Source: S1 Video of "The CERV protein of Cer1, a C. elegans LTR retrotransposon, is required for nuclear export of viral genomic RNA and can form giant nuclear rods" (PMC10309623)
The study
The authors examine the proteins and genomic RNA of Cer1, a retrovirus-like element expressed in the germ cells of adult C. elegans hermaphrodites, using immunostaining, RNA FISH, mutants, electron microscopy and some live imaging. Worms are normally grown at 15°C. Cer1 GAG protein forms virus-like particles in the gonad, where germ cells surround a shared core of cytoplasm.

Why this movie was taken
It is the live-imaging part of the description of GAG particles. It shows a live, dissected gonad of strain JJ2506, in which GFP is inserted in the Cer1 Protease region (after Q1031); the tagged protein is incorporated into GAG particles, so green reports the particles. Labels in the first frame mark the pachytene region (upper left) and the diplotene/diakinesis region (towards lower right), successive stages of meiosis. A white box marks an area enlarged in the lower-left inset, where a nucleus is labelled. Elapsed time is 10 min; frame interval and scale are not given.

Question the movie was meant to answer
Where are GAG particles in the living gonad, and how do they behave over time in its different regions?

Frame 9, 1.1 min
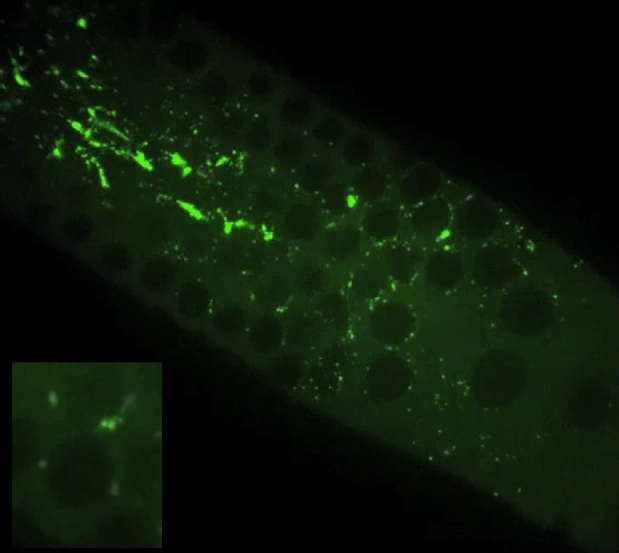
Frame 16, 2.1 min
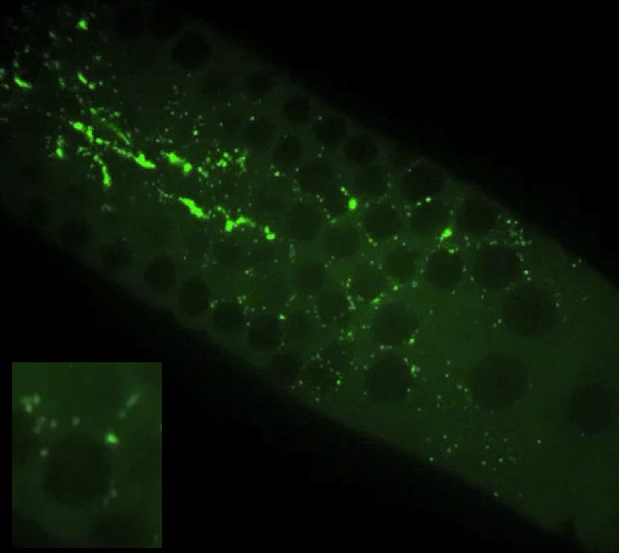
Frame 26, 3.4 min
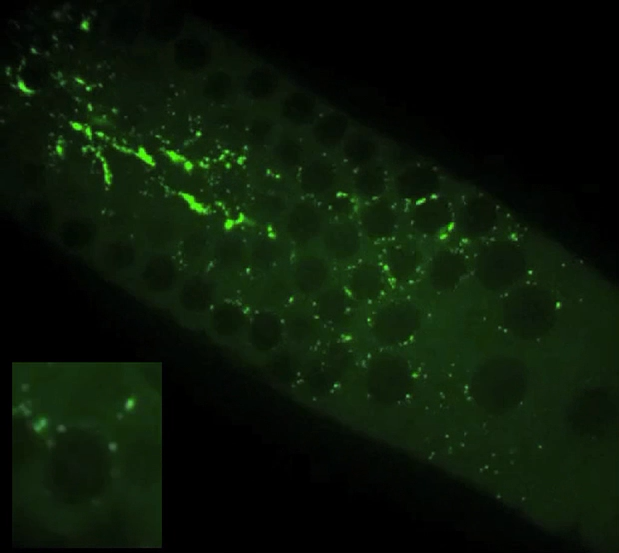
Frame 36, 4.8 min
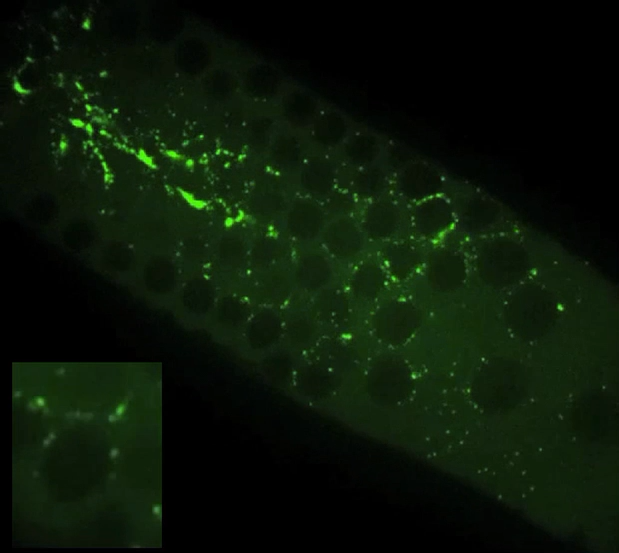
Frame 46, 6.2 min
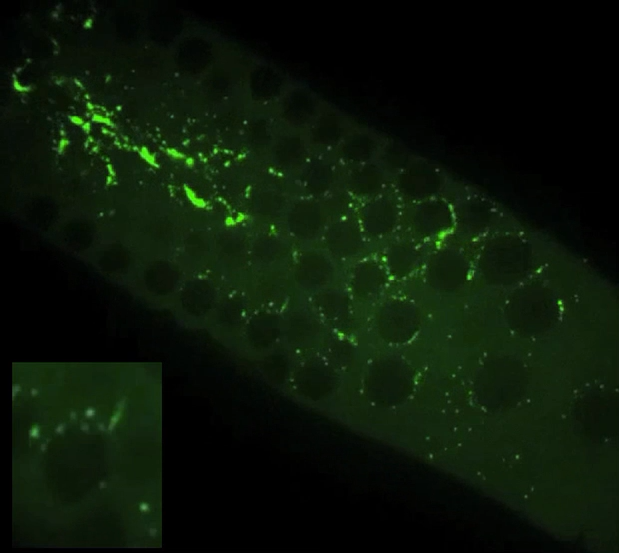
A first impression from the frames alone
Particles gather, spread as a perinuclear arc, then regather at nearly the same site. Seen: a compact cluster by 1.1 min becomes a two-part body by 3.4 min, a beaded chain along the nuclear edge by 4.8 min, a continuous arc at 5.1-6.2 min, a streak at 7.1 min and a dense wedge at 7.5 min that persists. The nucleus hardly moves, and nearby chains do different things. Inference: the gap may hold a local organiser, such as a microtubule focus, that repeatedly captures particles. A narrow cytoplasmic pocket could do the same. The wedge gains more signal than the arc loses, so particles also arrive from elsewhere or come into focus. Repeated gathering at one site is more informative than random jitter, but it is one site in one gonad.

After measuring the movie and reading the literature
Virus-like particles appear to join a nuclear-edge clump
Beside one nucleus in one live worm gonad, a chain of retrovirus-like particles that first appeared apart from a clump seems to shift round the nuclear edge and join it, but nearby nuclei show no general tendency to gather particles and movement through the focal plane is not ruled out.

The idea of a local organiser that repeatedly gathers Cer1 particles does not hold up. I surveyed 13 nuclei in the post-pachytene region. Gains and losses of particles by sectors of the nuclear edge were balanced, 52 against 54. Lose-and-regain occurred at 7 of 13 nuclei, so regathering is not special to this gap. In 13 of 13, signal was no more concentrated late than early. Microtubules, membranes and depth are not imaged, so the mechanism cannot be tested here.

The event itself is partly real. The movie has only about 23 distinct images, about 25 s apart. At one nucleus, a cluster, two-part body, arc, streak and wedge follow one another while the nucleus stays in place. Unwrapping the nuclear edge changes the story: the arc begins as a separate body at the top of the nucleus by 2-3 min, with a dark sector between it and the cluster. It lengthens, its centre shifts clockwise from 253 to 317 degrees, its rear empties, and the wedge grows. Between 4.4 and 7.4 min the arc loses 10.8k units and the gap gains 11.8k. This looks like two populations merging more than one cluster leaving and returning.

Several measurements weaken even that. An automatic rotation estimate did not recover the clockwise shift. Loss and gain balance only over one interval, and the neighbourhood brightens by about 45%. Image sharpness is higher while the arc is visible and lower after it vanishes, so particles passing through the focal plane remain a serious rival. The wedge is displaced from the first cluster. Of two other clumps examined, one formed from a chain and one fell apart. No particle was followed from frame to frame.

The strain table lists PGL-1::GFP beside the Cer1 reporter, which the movie legend omits. Several pachytene nuclei lack the ring of dots P granules would give, so the signal is probably mostly GAG.

The paper already reports streams of particles moving toward and around nuclei, and Figs 2F, S5 and S7 show such particles in still images. The 2012 paper from the same laboratory described microtubule-dependent clusters and crescents and proposed a nucleus-associated organising centre. What is left is one live example, at 1 of 13 nuclei in one gonad, of a separate chain apparently joining a clump. The other two movies are fixed CERV stacks and cannot repeat it. Fast volumes with labelled microtubules are needed.

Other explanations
1. Particles or a curved sheet moving through one focal plane, about 0.30. For: sharpness of the post-pachytene region is 12-13 at f28-f45 while the arc is visible and 10.2 at f60 when it is gone (my first draft wrongly said there was no swing); neighbourhood total rises about 45%. Against: nuclear position and radius steady; orderly shift. The sharpness measure also rises simply when more puncta are present.
2. First reader's spread-and-return of one cluster, about 0.10. For: cluster stretches at f28-f42. Against: top body existed earlier across a dark sector.
3. Crowding or passive trapping in a narrow gap, about 0.10, compatible with the best explanation. For: wedge ends in a gap of fitted width 12-16 px. Against: a shift along the curved edge; PMC3315495 says streaming does not appear to carry cytoplasm into these earlier germ cells.
4. Dedicated repeated organiser at this gap, about 0.05. For: clumps near one place twice. Against: lose-and-regain is common (7 of 13 nuclei) and no net concentration (0 of 13).
5. P granules, separate question of label identity, about 0.1 as main signal. S1 Table lists PGL-1::GFP as well as cer1Protease::GFP in JJ2506, not mentioned in the legend; may be a misprint (inference). Against: several edge pachytene nuclei have only 0.3-1.9 puncta per 100 px of perimeter versus about 9 here, while P granules ring pachytene nuclei (Fig 1C). Some circles in a check are misfits.
6. Video artefact: repeated frames only reduce sampling; red and blue follow green brightness, no independent second label.

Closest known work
PMC3315495 (opened; nearest). Same: Cer1 capsids move from core to nuclei at late pachytene/diplotene, form perinuclear clusters and crescents, depend on drug-sensitive microtubules; a focus near the envelope and a nuclear-associated MTOC are already proposed. Left as new: one live, single-plane example in which a separately formed chain appears to shift round a nucleus and join a clump.
PMC10309623 (opened, source). Same movie; streams around nuclei reported; event not described.
PMC4608005 (opened by keyword): NOCA-1 and gamma-tubulin arrays at germline compartment surfaces; no Cer1.
PMC3873405 (abstract opening only): GFP-tagged M-PMV capsid transport on microtubules in cultured cells.

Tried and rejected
Spread-and-return as main process: contradicted by the earlier separate top body. General convergence or privileged site: survey of 13 nuclei against. My earlier claim that sharpness excludes focus change: withdrawn. Second colour label: none found. Early versus late angular concentration for 67 fitted circles: misfits and low counts, not used. Searches for live Cer1 capsid imaging showed no relevant paper beyond the 2012 and 2023 ones. Limits of a check: nuclei hand-chosen, neighbouring annuli overlap, thresholds arbitrary, no simulated null.

